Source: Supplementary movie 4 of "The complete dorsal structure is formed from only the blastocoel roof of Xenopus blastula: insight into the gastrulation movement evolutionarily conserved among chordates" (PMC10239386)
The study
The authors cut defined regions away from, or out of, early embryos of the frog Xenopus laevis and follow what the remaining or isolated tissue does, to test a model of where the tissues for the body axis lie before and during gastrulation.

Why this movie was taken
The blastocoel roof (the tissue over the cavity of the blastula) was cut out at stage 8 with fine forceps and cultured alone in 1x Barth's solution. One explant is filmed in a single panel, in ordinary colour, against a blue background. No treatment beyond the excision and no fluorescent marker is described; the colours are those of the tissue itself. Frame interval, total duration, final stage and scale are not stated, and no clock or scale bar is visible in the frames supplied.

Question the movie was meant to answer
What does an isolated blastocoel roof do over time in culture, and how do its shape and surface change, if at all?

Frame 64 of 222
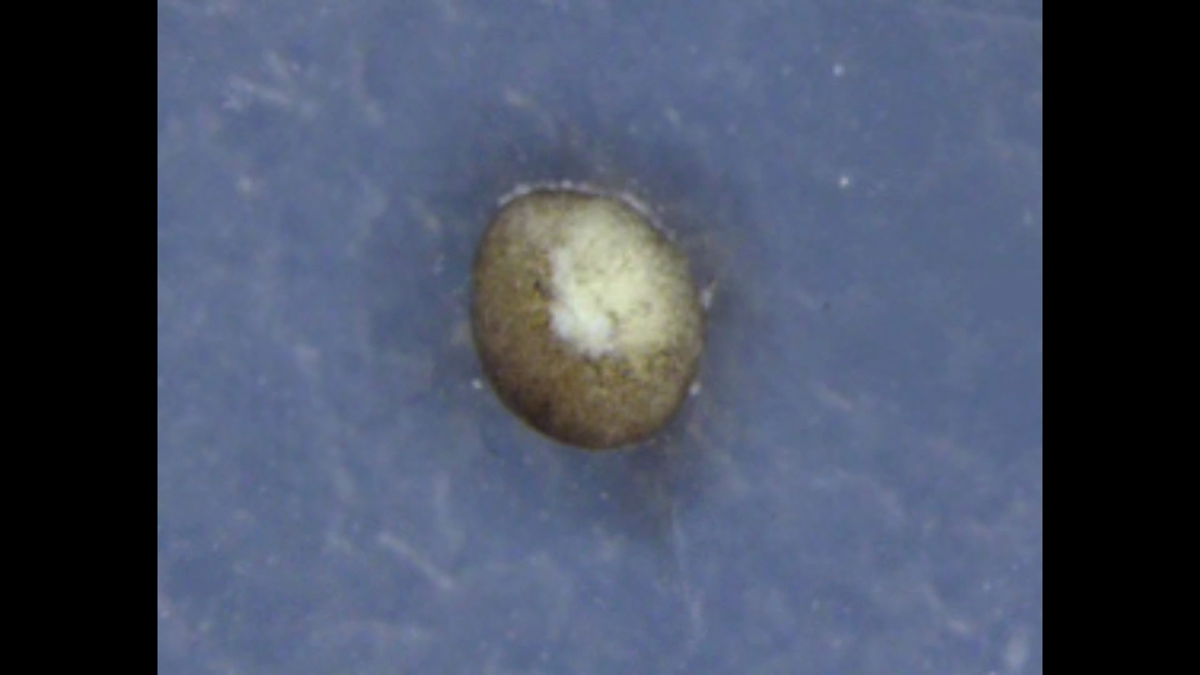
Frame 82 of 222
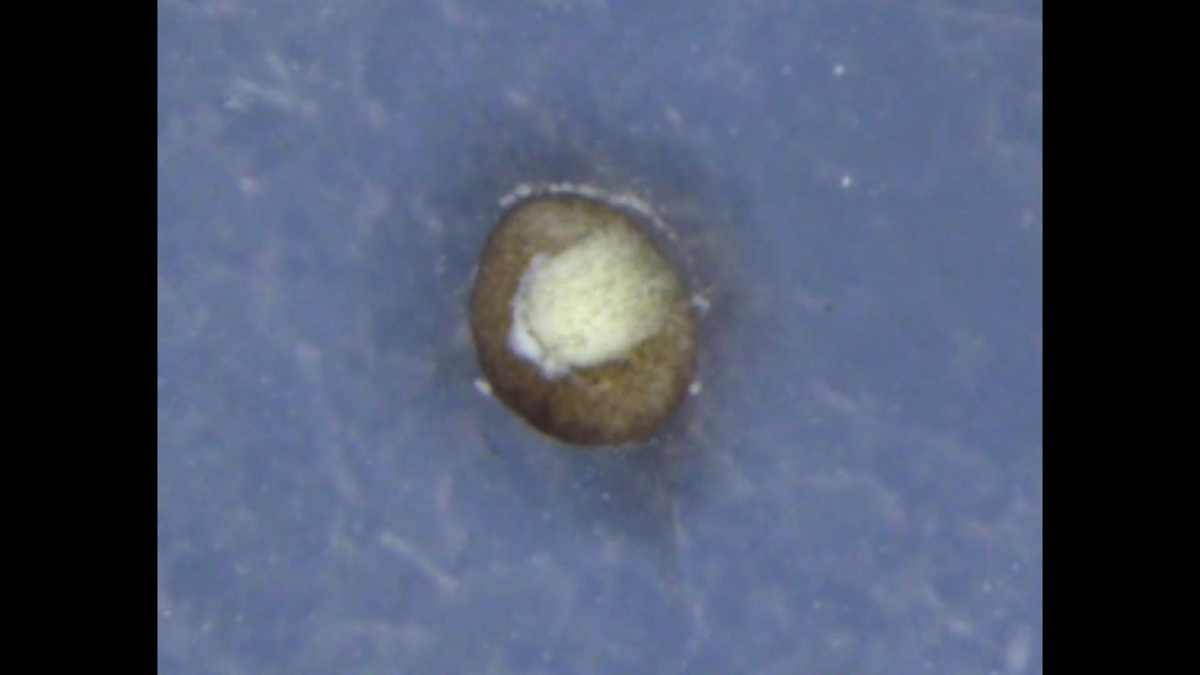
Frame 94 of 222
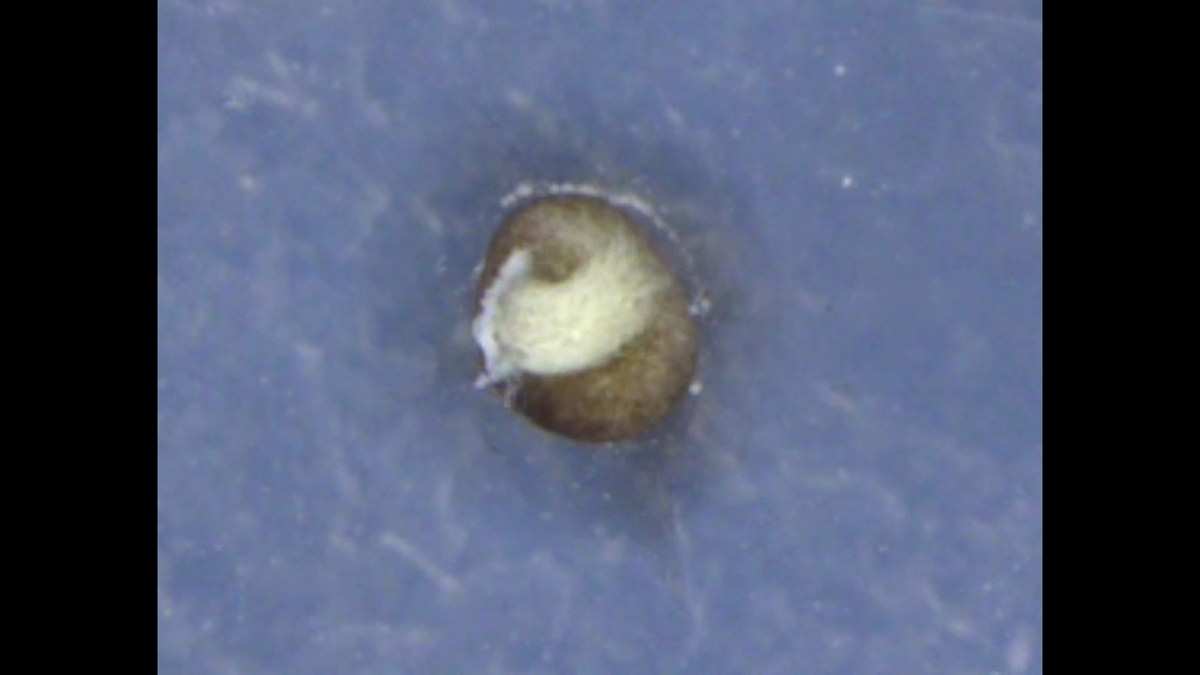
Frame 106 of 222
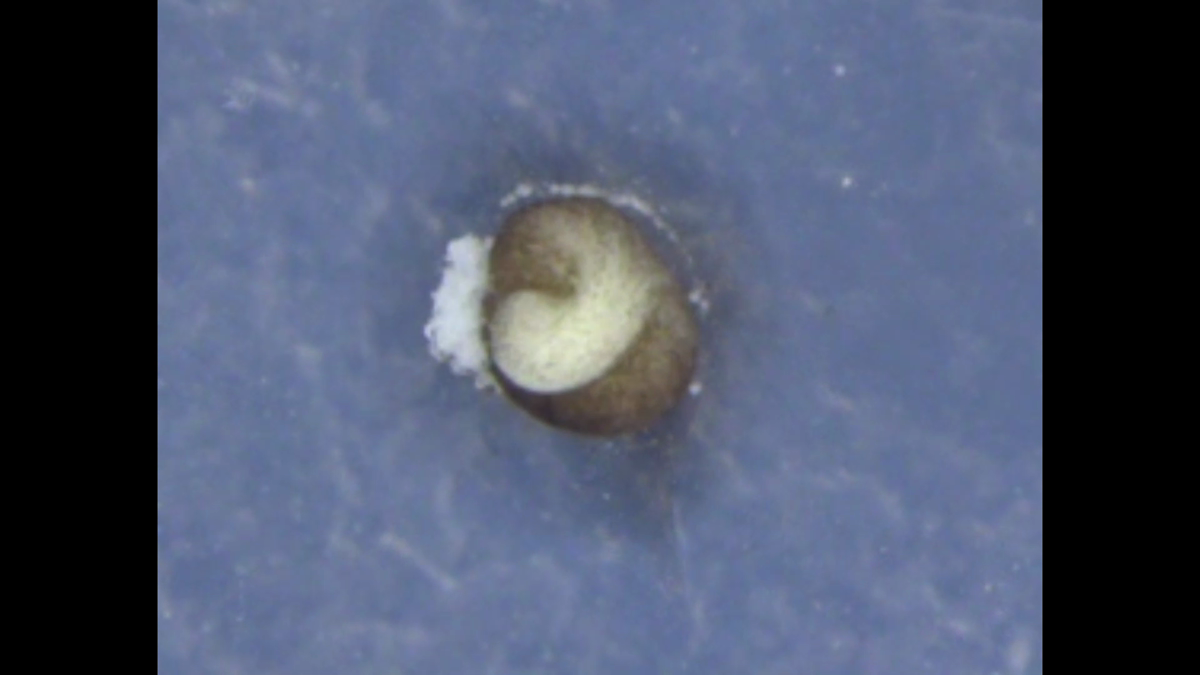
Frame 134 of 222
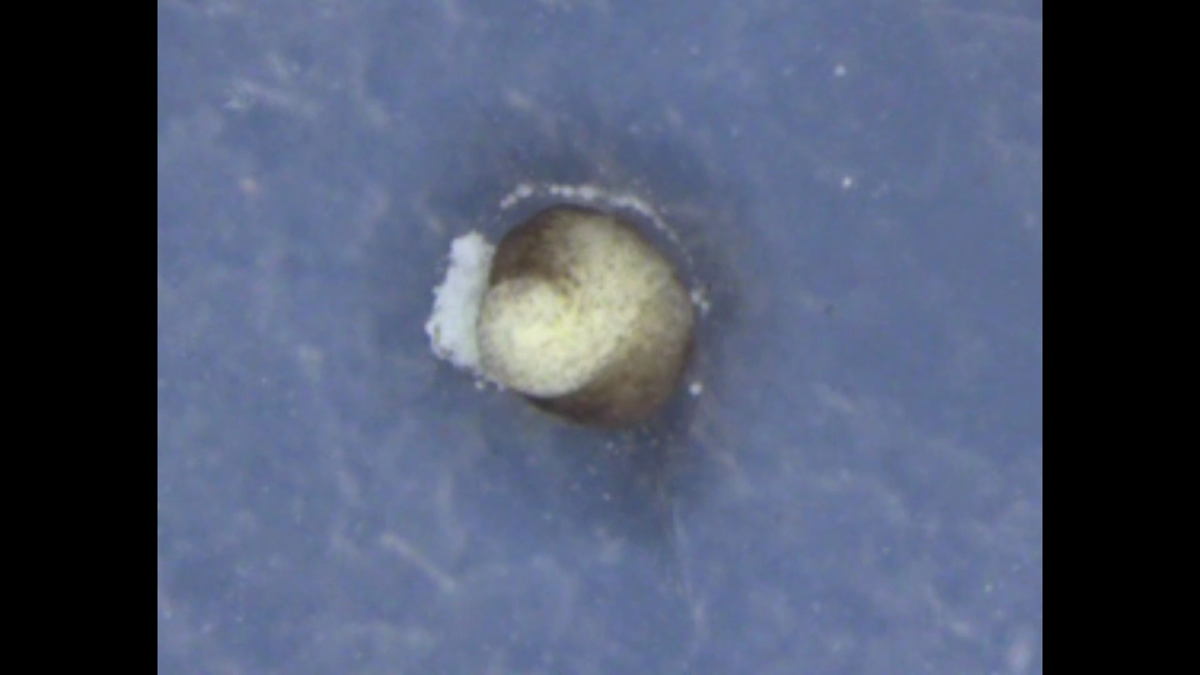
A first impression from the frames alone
After closure stalls, one pale sector sets off in a single direction, stretches into a band and overrides pigmented epithelium. Seen: up to about frame 64 the epithelium closes in on the bare patch from several sides. From about 64-70 the flecked pale sector alone advances, its front crosses fixed dark flecks, its flecks line up in streaks along the direction of travel (76-95), and its trailing end stays nearly in place so the sector lengthens. Established: untreated animal caps usually just round up, whereas dorsal marginal or dorsal ectodermal tissue can converge and extend. Inference: the isolated roof may contain a region with its own directed, gastrulation-like movement that starts after a delay independent of wound closure. Passive bulging or folding driven by tension in the neighbouring tissue remains possible.

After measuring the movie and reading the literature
Cut-out frog roof gastrulates from one side
In the one filmed piece of early frog embryo cut out and grown alone, one pale side lengthens, narrows and slides across the face over darker skin, most likely because the piece includes the future back, which carries on gastrulating as the authors already report.

What is missing comes first. This is one explant, unlabelled, without a clock and without a ventral-only control. Dorsal identity, cell intercalation and involution are therefore untested here.

The movement itself is real in 1 of 1 filmed roofs. The pigmented edge closes inward until about frame 57-63, then reverses, and the pale side travels to the far flank by about frame 93 at 2.6 px/frame. Of five pale landmarks, the three at the front and middle move 109-124 px and the two at the rear and lower right 28-34 px. Of five outside, three move 4 px or less, one stays until frame 78, and one is carried off by the front. Lengthening is up to 2.3-fold, narrowing about 0.73. Flow agrees (1.4-1.7 against 0.8) with little rotation to frame 86. Dark streaks stand still and end at the front on three of three lines, with a fleck pushed on one. No splice lies in the window.

Some results cut against a tidy picture. The streaks lie 24-30 degrees off the travel axis. Front tissue moves faster than the visible edge, so it bunches or squeezes the bare strip. Rotation reaches about 15 degrees by frame 98. No ring-shaped blastopore was seen.

The best reading, about 80%, is that the pale sector is the dorsal margin undergoing convergent extension and advancing like a dorsal lip. The authors' drawing keeps the organizer in this explant, and they report that such explants gastrulate into tailbud embryos. Two of four other movies, both retaining dorsal margin, show a similar tongue that later bears a groove; this comparison is by eye and across different operations. Pulling by neighbouring tissue remains possible (about 10%).

The first reader's idea of a directed, gastrulation-like region is right in kind. The contrast with untreated caps does not apply, since this piece is larger than a cap. Independence from wound closure is unsupported, as the two phases meet at one turning point.

The source paper already reports the biology. Faster dorsal than ventral closure is known, as is delayed convergent extension in isolated marginal zones, and the blastula roof's dorsal region holds organizer precursors. What remains is descriptive: the reversal, the override and the shedding of bare cells in one explant, and a patch still open at frame 60 despite 'rapidly closed'. The finding is ordinary and low in novelty.

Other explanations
(a) Tension-driven closure or passive bulging, the pale side being pulled or pushed by its neighbours: about 10%. For: closure came first, the turning point is immediate, and the pale patch already strained slightly (1.16/0.95) before it. Against: the edge reverses, and the dark lower patch barely strains to f86. No cutting or force test exists, so it is not excluded.

(b) Rigid rotation or rolling: about 3%. Against: static outside landmarks and rotation of a few degrees to f86. For: rotation reaches about 15 degrees over f62-98, and whole-body turning is clear after about f130.

(c) A behaviour of any wound edge without dorsal identity: about 6%. No ventral roof was filmed, so not excluded; the single direction and the match to movie 3 argue against it.

(d) Artefact, drift or splice: under 1%.

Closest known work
Nearest: PMC10239386 (opened; source): same explant and same conclusion of autonomous gastrulation; lacks the kinematics.

PMC5896886 (opened, passages): from stage 10.5, convergent extension makes blastopore closure anisotropic, the dorsal and dorsolateral sides closing over vegetal endoderm faster than the ventral. Same kind of one-sided advance, but not an isolated blastula roof over pigmented epithelium.

PMC9064293 (opened, passages): giant marginal-zone explants converge uniformly first and shift to convergent extension about 2 h after gastrulation onset; ventralized ones do not. Same delayed onset in isolated tissue; sandwiches, not a closing roof.

PMC406387 (opened, passages): the blastula dorsal animal region just above the blastocoel floor holds organizer and neuroectoderm precursors and is specified to form neural tissue. Explains a dorsal side in the roof; this movement was not in the passages read.

PMC4402005 (opened, passages): same group's earlier model; no roof explant found in the passages read.

Left as new: only descriptive detail from one explant (reversal, override, shedding). Searches of open titles and abstracts found no other film of an isolated stage 8 roof doing this; older closed literature was not searchable.

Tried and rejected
Pale-area segmentation joins bare cells and pale epithelium, so it is not used as wound size. Flow strain past f86 was set aside because residuals reach 14-19 px. The dark-left flow patch (0.30) is unreliable because flow leaks across the moving front, though it could hide real compression. The flow box on the debris arc gave a false stretch (1.37) because it straddles the explant edge; direct tracking there is static. Streak coherence after about f98 includes shading. 'Starts after a delay independent of wound closure' could not be tested: no clock, and closure ends just as the advance begins. Ventral-only roofs, cell-level imaging and markers do not exist in this material.

